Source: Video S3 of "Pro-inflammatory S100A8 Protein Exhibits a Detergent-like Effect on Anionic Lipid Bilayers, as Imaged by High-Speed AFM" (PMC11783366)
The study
The authors use purified S100A8 and artificial lipid membranes of several compositions, with high-speed atomic force microscopy (HS-AFM), dye-leakage and electrical measurements, to test whether and how the protein affects membranes. No cells are filmed.

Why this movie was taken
It follows a single isolated patch of supported bilayer made of DOPC/DOPE/DOPS/cholesterol (2/3/3/2; DOPS is negatively charged phosphatidylserine) on mica. S100A8 without added calcium is injected into the fluid cell during imaging (final 10 µM; HEPES/NaOH buffer, pH 7.4, 22 °C). There is no fluorescent label: colour shows surface height, brighter being higher; the membrane is the bright area and mica the darker background. Single panel, scanned at one frame per 5 s, 200 × 200 pixels. Scale bar 200 nm. The first frame has no clock; the last reads 00:03:20. The clock probably counts from injection, but this is not stated.

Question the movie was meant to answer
Does the shape, area or surface of this membrane patch change after S100A8 is added, and if so where and how fast?

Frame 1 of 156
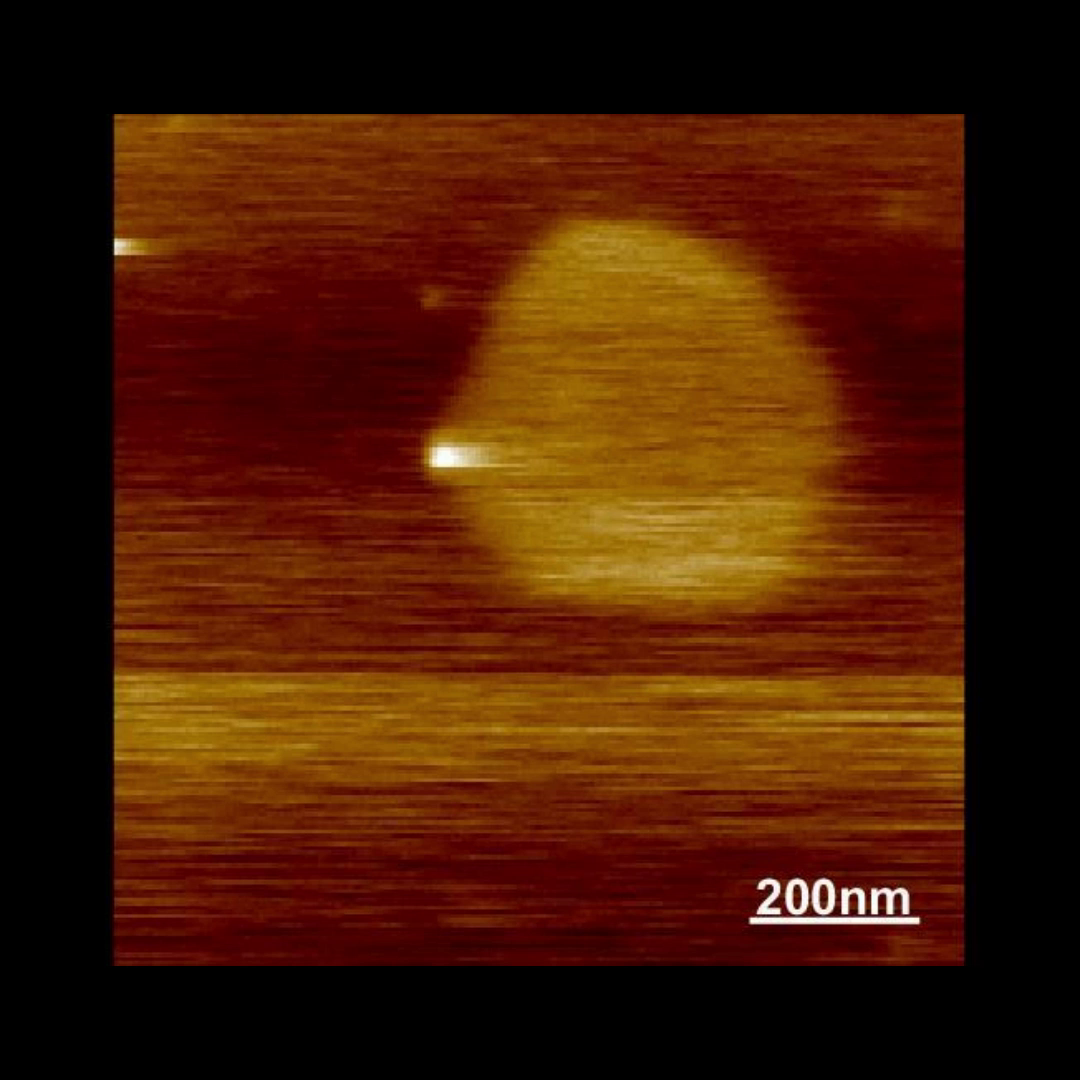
The system is a single island of lipid bilayer resting on mica, a minimal stand-in for the phosphatidylserine-containing face of a cell membrane. Two fluid leaflets of DOPC, DOPE, DOPS and cholesterol lie over a thin water film. Unsaturated lipids like these normally diffuse freely at 22 °C, while line tension, the cost of the strained lipids at the rim, favours a smooth, rounded outline. DOPS gives the surface negative charge, and DOPE and cholesterol favour negative curvature. S100A8, a small protein that other work shows forms dimers, will meet this membrane without added calcium, so the test is whether it can bind, insert, or remove lipid from the rim or the interior.

The patch is now intact and continuous, roughly 490 by 460 nm, with no resolved holes or protein clusters. Its mostly smooth rim suggests a fluid, relaxed membrane. The exception is a blunt corner where a much taller particle sits, probably an unfused vesicle or lipid aggregate pinning the edge, though its identity is unknown. The raised band across the full scan width below the patch is a height-baseline jump, not membrane, and the similar streaking could hide small surface changes. With no clock shown, I take this as the probable starting state, before or around injection.

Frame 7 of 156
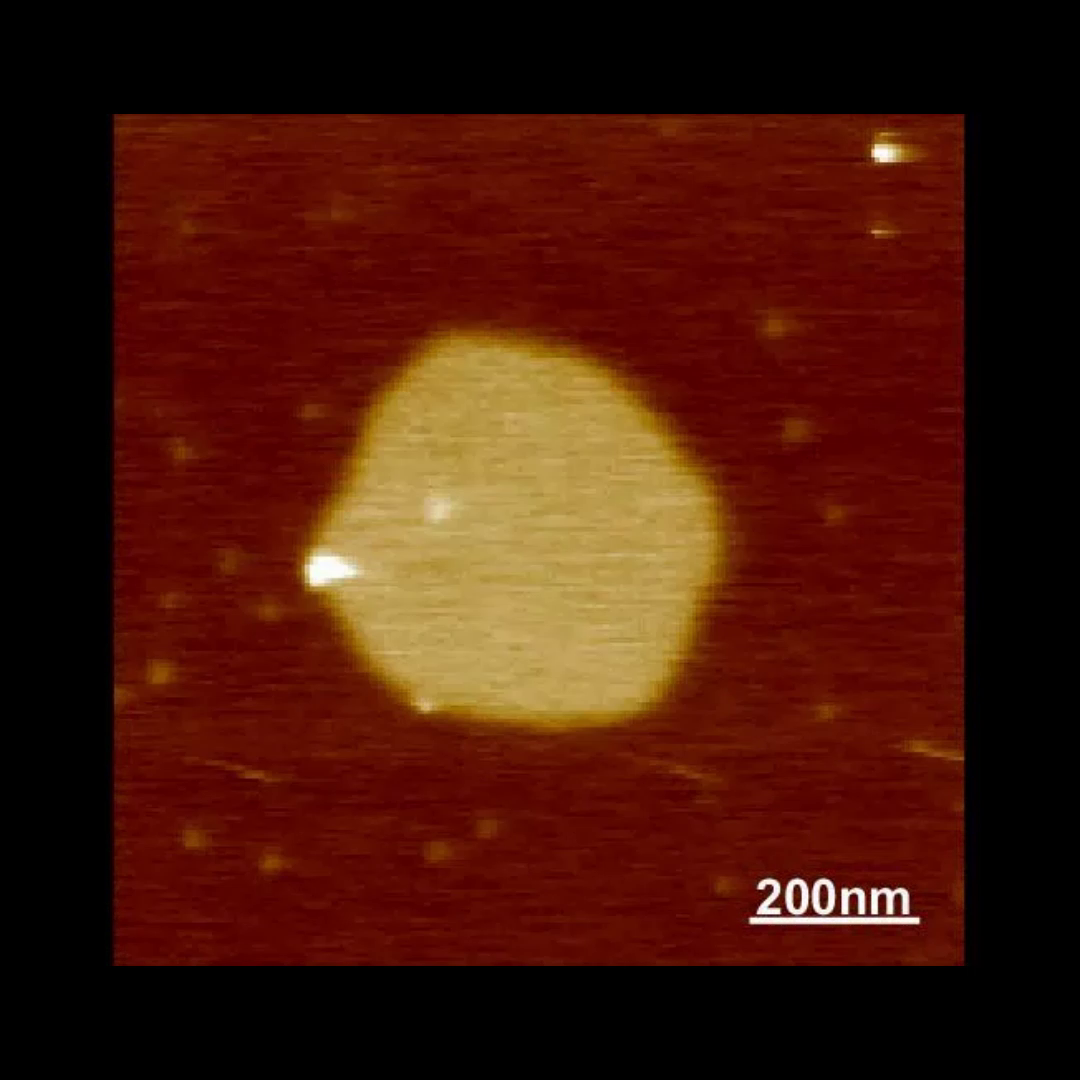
The bilayer stays intact and keeps its area. It still spans about 480 by 460 nm, with no resolved hole or retreat of the rim, so S100A8, if already present, has not measurably removed lipid. The patch and its tall edge particle shifted together, which is stage drift, and the brighter surface follows a height-baseline reset rather than membrane thickening.

Small particles now dot the mica, and one low bump sits on the membrane interior. They could be arriving S100A8 assemblies, but the noisy first scan might have hidden most of them. The bump and a small kink in the rim hold the same positions relative to the tall particle across two scans. A protein diffusing freely with fluid lipids would normally wander in seconds, so the bump is probably anchored to mica or trapped beneath the bilayer.

I earlier called most of the rim smooth; the clearer scan shows straighter stretches meeting at blunt corners, suggesting that pinning to the support partly resists rounding by line tension.

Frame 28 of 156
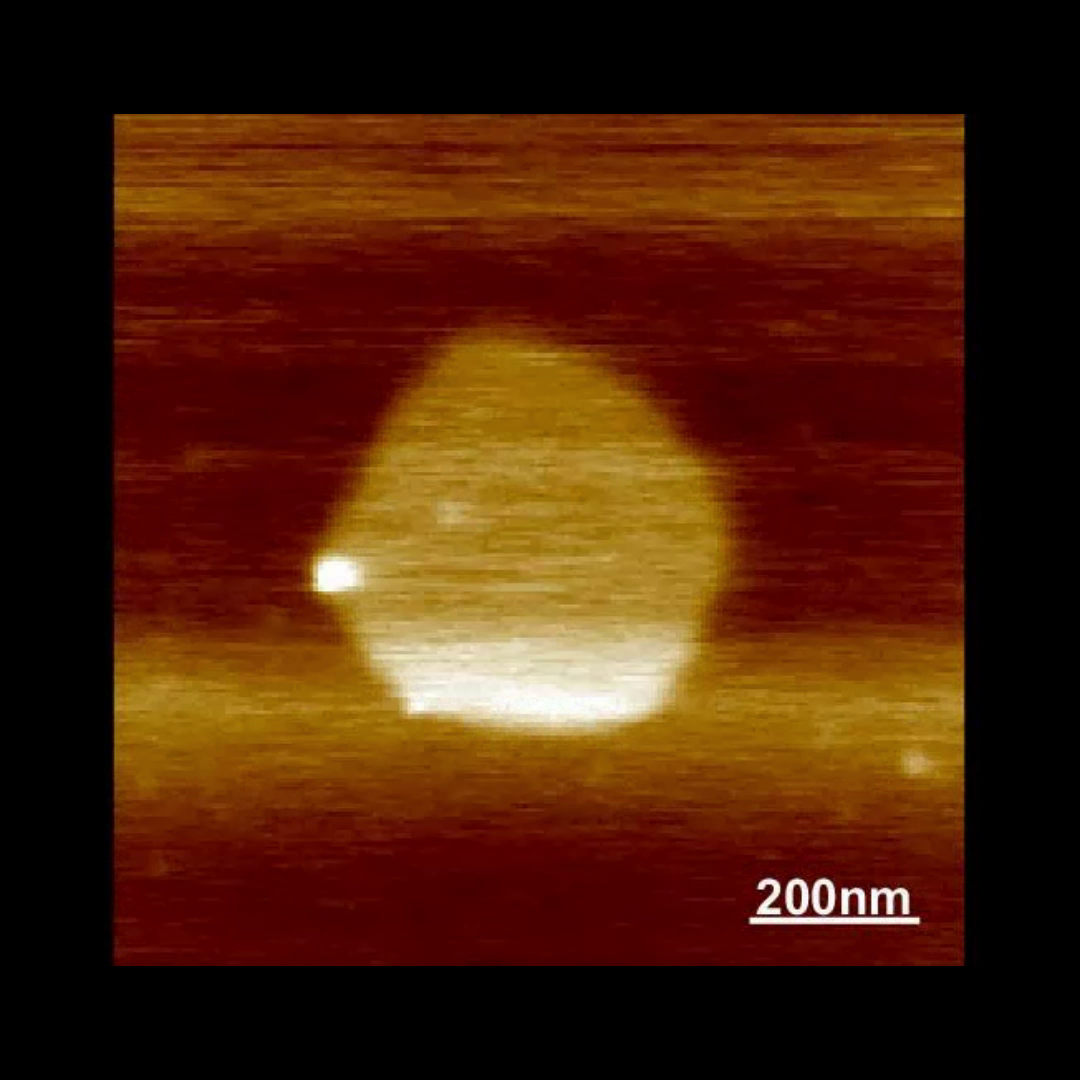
The bilayer is still holding its form: with no clock yet and no resolved hole, thinning or rim loss, there is no sign that S100A8 is acting on it. The patch keeps its blunt corners, its span of about 480 by 460 nm and its area within about 2% over the clear scans, so repeated tapping in this imaging state does not erode it. The bright lower part in the latest scan is not a thickened membrane, because the height bands continue across the bare mica, so the tip or cantilever baseline was disturbed. Mild banding of this kind also comes and goes in the companion DOPC/cholesterol movie before its clock starts, so it need not mark the injection.

The interior bump, rim kink and most mica particles kept their relative positions while the scans were clear, which supports anchoring. I earlier suggested these particles might be arriving S100A8; their early presence and lack of accumulation now favour residual lipid or other pre-existing adsorbates. The tall edge particle scans intermittently as broken lines, so it is probably soft or loosely held.

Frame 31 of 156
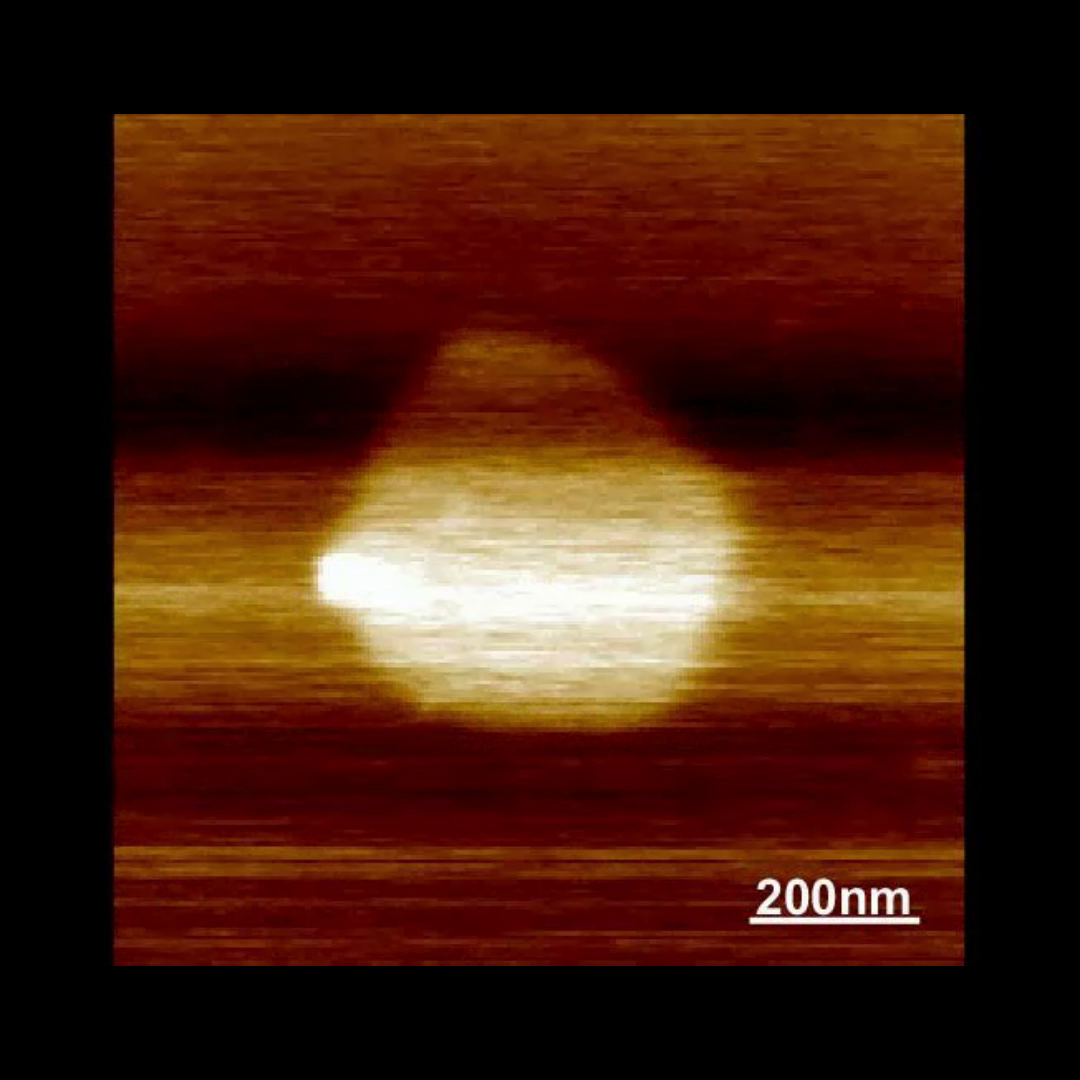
The bilayer still shows no resolved response, which fits a system that has not yet met S100A8. Only one new scan, about 5 s, separates these views, and in it the membrane keeps its closed outline, blunt corners and rim kink, spanning roughly 480 by 460 nm with no hole or retreating edge. The slight outward move of the rim opposite the tall particle is comparable to drift plus edge blur, so I do not read it as spreading.

Alternating high and low bands now cross both membrane and mica, so the bright interior is not protein coating or thickening. The cause of this disturbance is unknown; without a clock it is no firm sign that protein has entered.

The tall particle looks broader and smeared toward the interior; poor tip tracking and a saturated height scale explain this more simply than lipid or protein gathering there. The interior bump is faintly discernible in place, again favouring anchoring. Binding of a thin protein layer would be hidden in this scan.

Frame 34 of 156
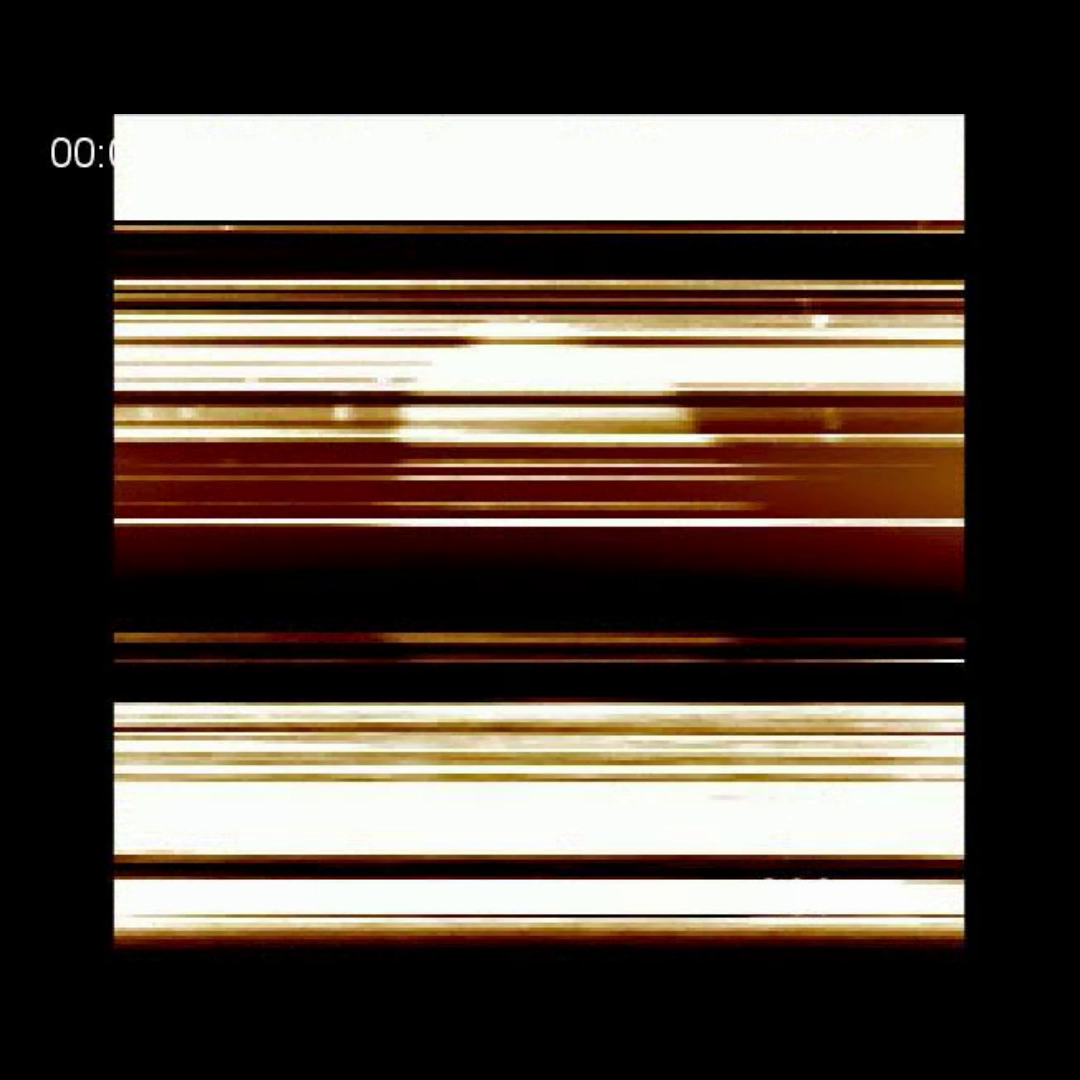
S100A8 is probably entering the fluid cell now: a clock appears for the first time, in the same scan in which the height signal swings between extremes across membrane and mica alike, as a violent liquid disturbance would cause. The companion DOPC/cholesterol movie shows the same pairing, a line-by-line jolt as its clock begins, which supports reading the clock as time from injection. Every scan so far would then be a protein-free baseline, in which the patch kept its shape and area.

The bilayer survives the jolt at least in part. Where lines still track, its narrow upper end and flank have recognisable edges, and its width about halfway down is still roughly 450 nm, shifted sideways by some 25 nm, which fits drift. The black and saturated bands are not holes or protein layers, because they run straight onto bare mica. The lower rim, interior and tall edge particle cannot be judged.

Protein must still mix and diffuse to the surface, so binding may begin within seconds, but this scan cannot show it.

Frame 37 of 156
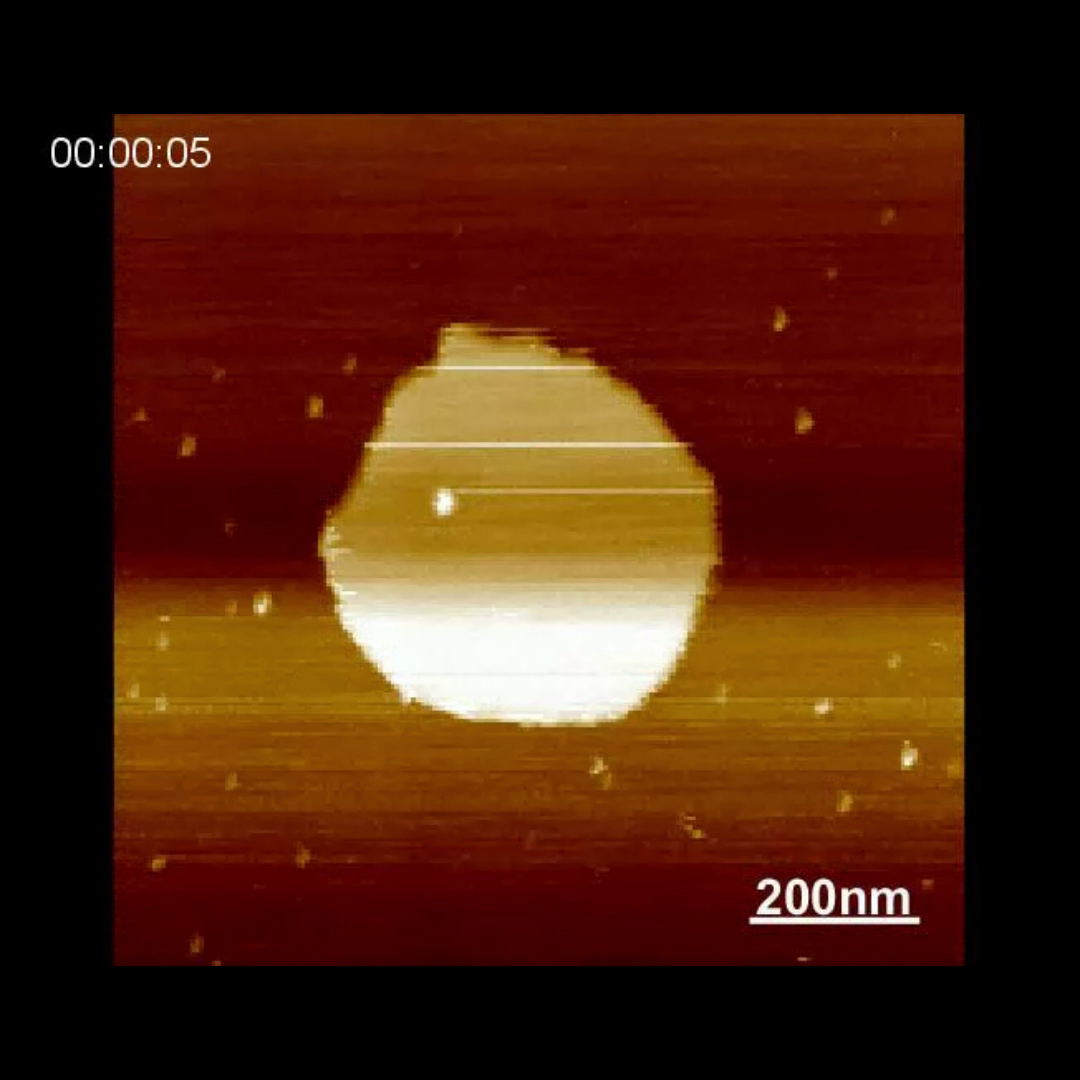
The bilayer has come through the probable injection whole, and five seconds into the clock S100A8 has caused no measurable loss of lipid. The patch spans about 470 by 470 nm, matching the earlier 480 by 460 nm within edge error, with no resolved hole or retreating rim. Its upper rim and the neighbouring mica particles moved together by about 35 nm since the jolt, so this is drift rather than spreading.

The jolt also changed how the tip meets the sample: edges that were blurred over about 35 to 40 nm are now sharp to about 20 nm. The steps along the upper corner may therefore be newly resolved rather than protein attack, and the tip may press differently from before. Somewhat more particles now stand out on the mica. Several lie where blurred ones lay before, so sharper imaging explains part of the rise, but newly landed S100A8 could add to it.

The tall edge particle no longer stands out; the jolt may have detached it, though the saturated lower membrane could hide a remnant. The interior bump scans much taller and more compact, probably the old anchored bump better resolved. The bright lower half shares its height band with mica, so it does not show S100A8 coating the membrane.

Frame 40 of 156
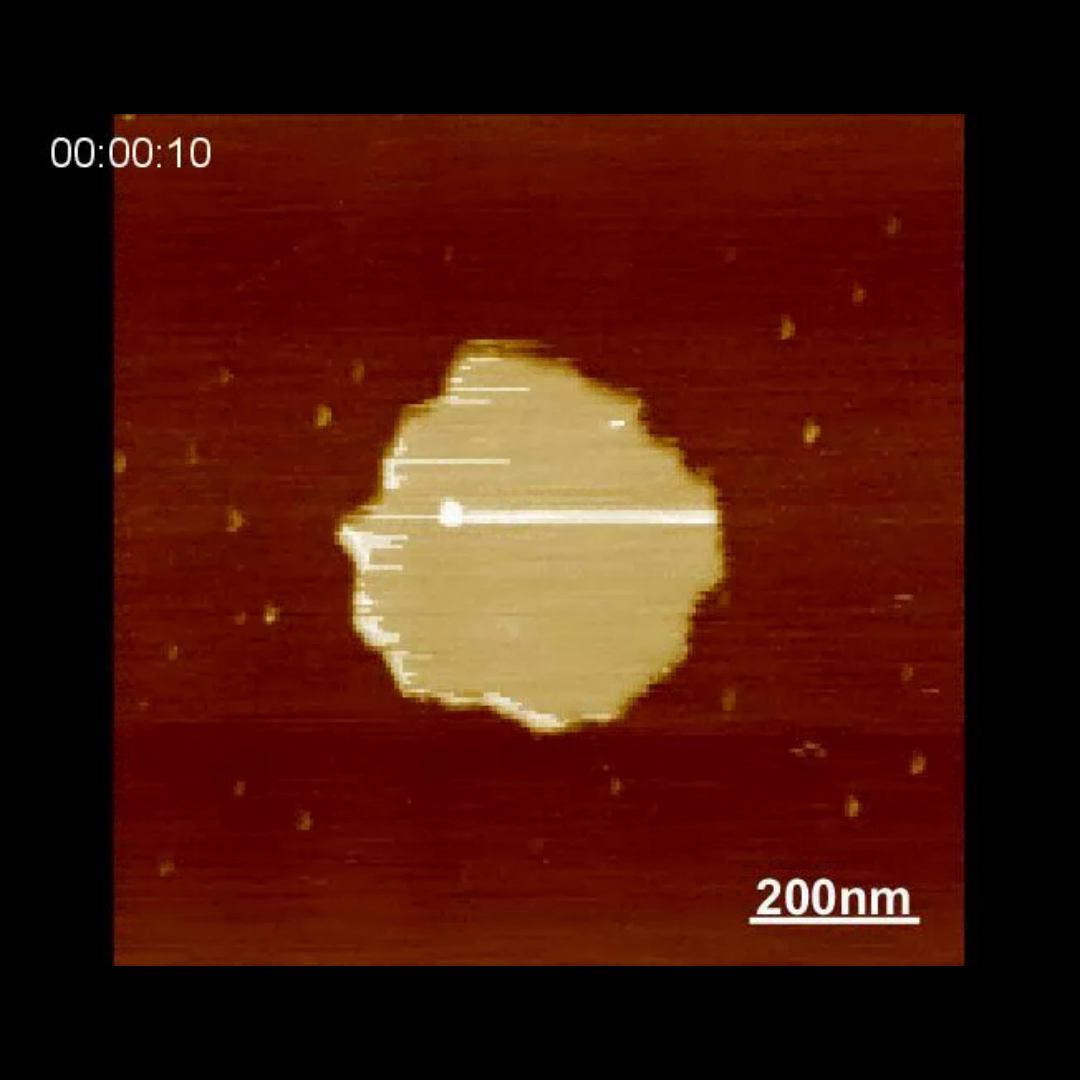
S100A8 has probably begun attacking the membrane at its free edge: within one 5 s scan, the smooth rim has become scalloped. Once drift is removed using the mica particles, bays 20 to 30 nm deep have opened along the upper right, lower right and lower left, while blunt spurs between them stay near the old outline. The patch still spans roughly 460 nm, but perhaps a tenth of its area is gone, and no hole is resolved inside.

Line tension should smooth a fluid rim, so roughening this fast suggests that something stabilises the exposed edge or removes lipid there. S100A8 may insert among the strained rim lipids, though tip damage or delayed effects of the injection remain possible.

Tall, streaky material lines the left and lower rim. It could be loosely held protein-lipid clusters, but tip overshoot may contribute. The interior bump stayed in place and scans larger, with a tip-disturbance streak, so it remains anchored but probably soft.

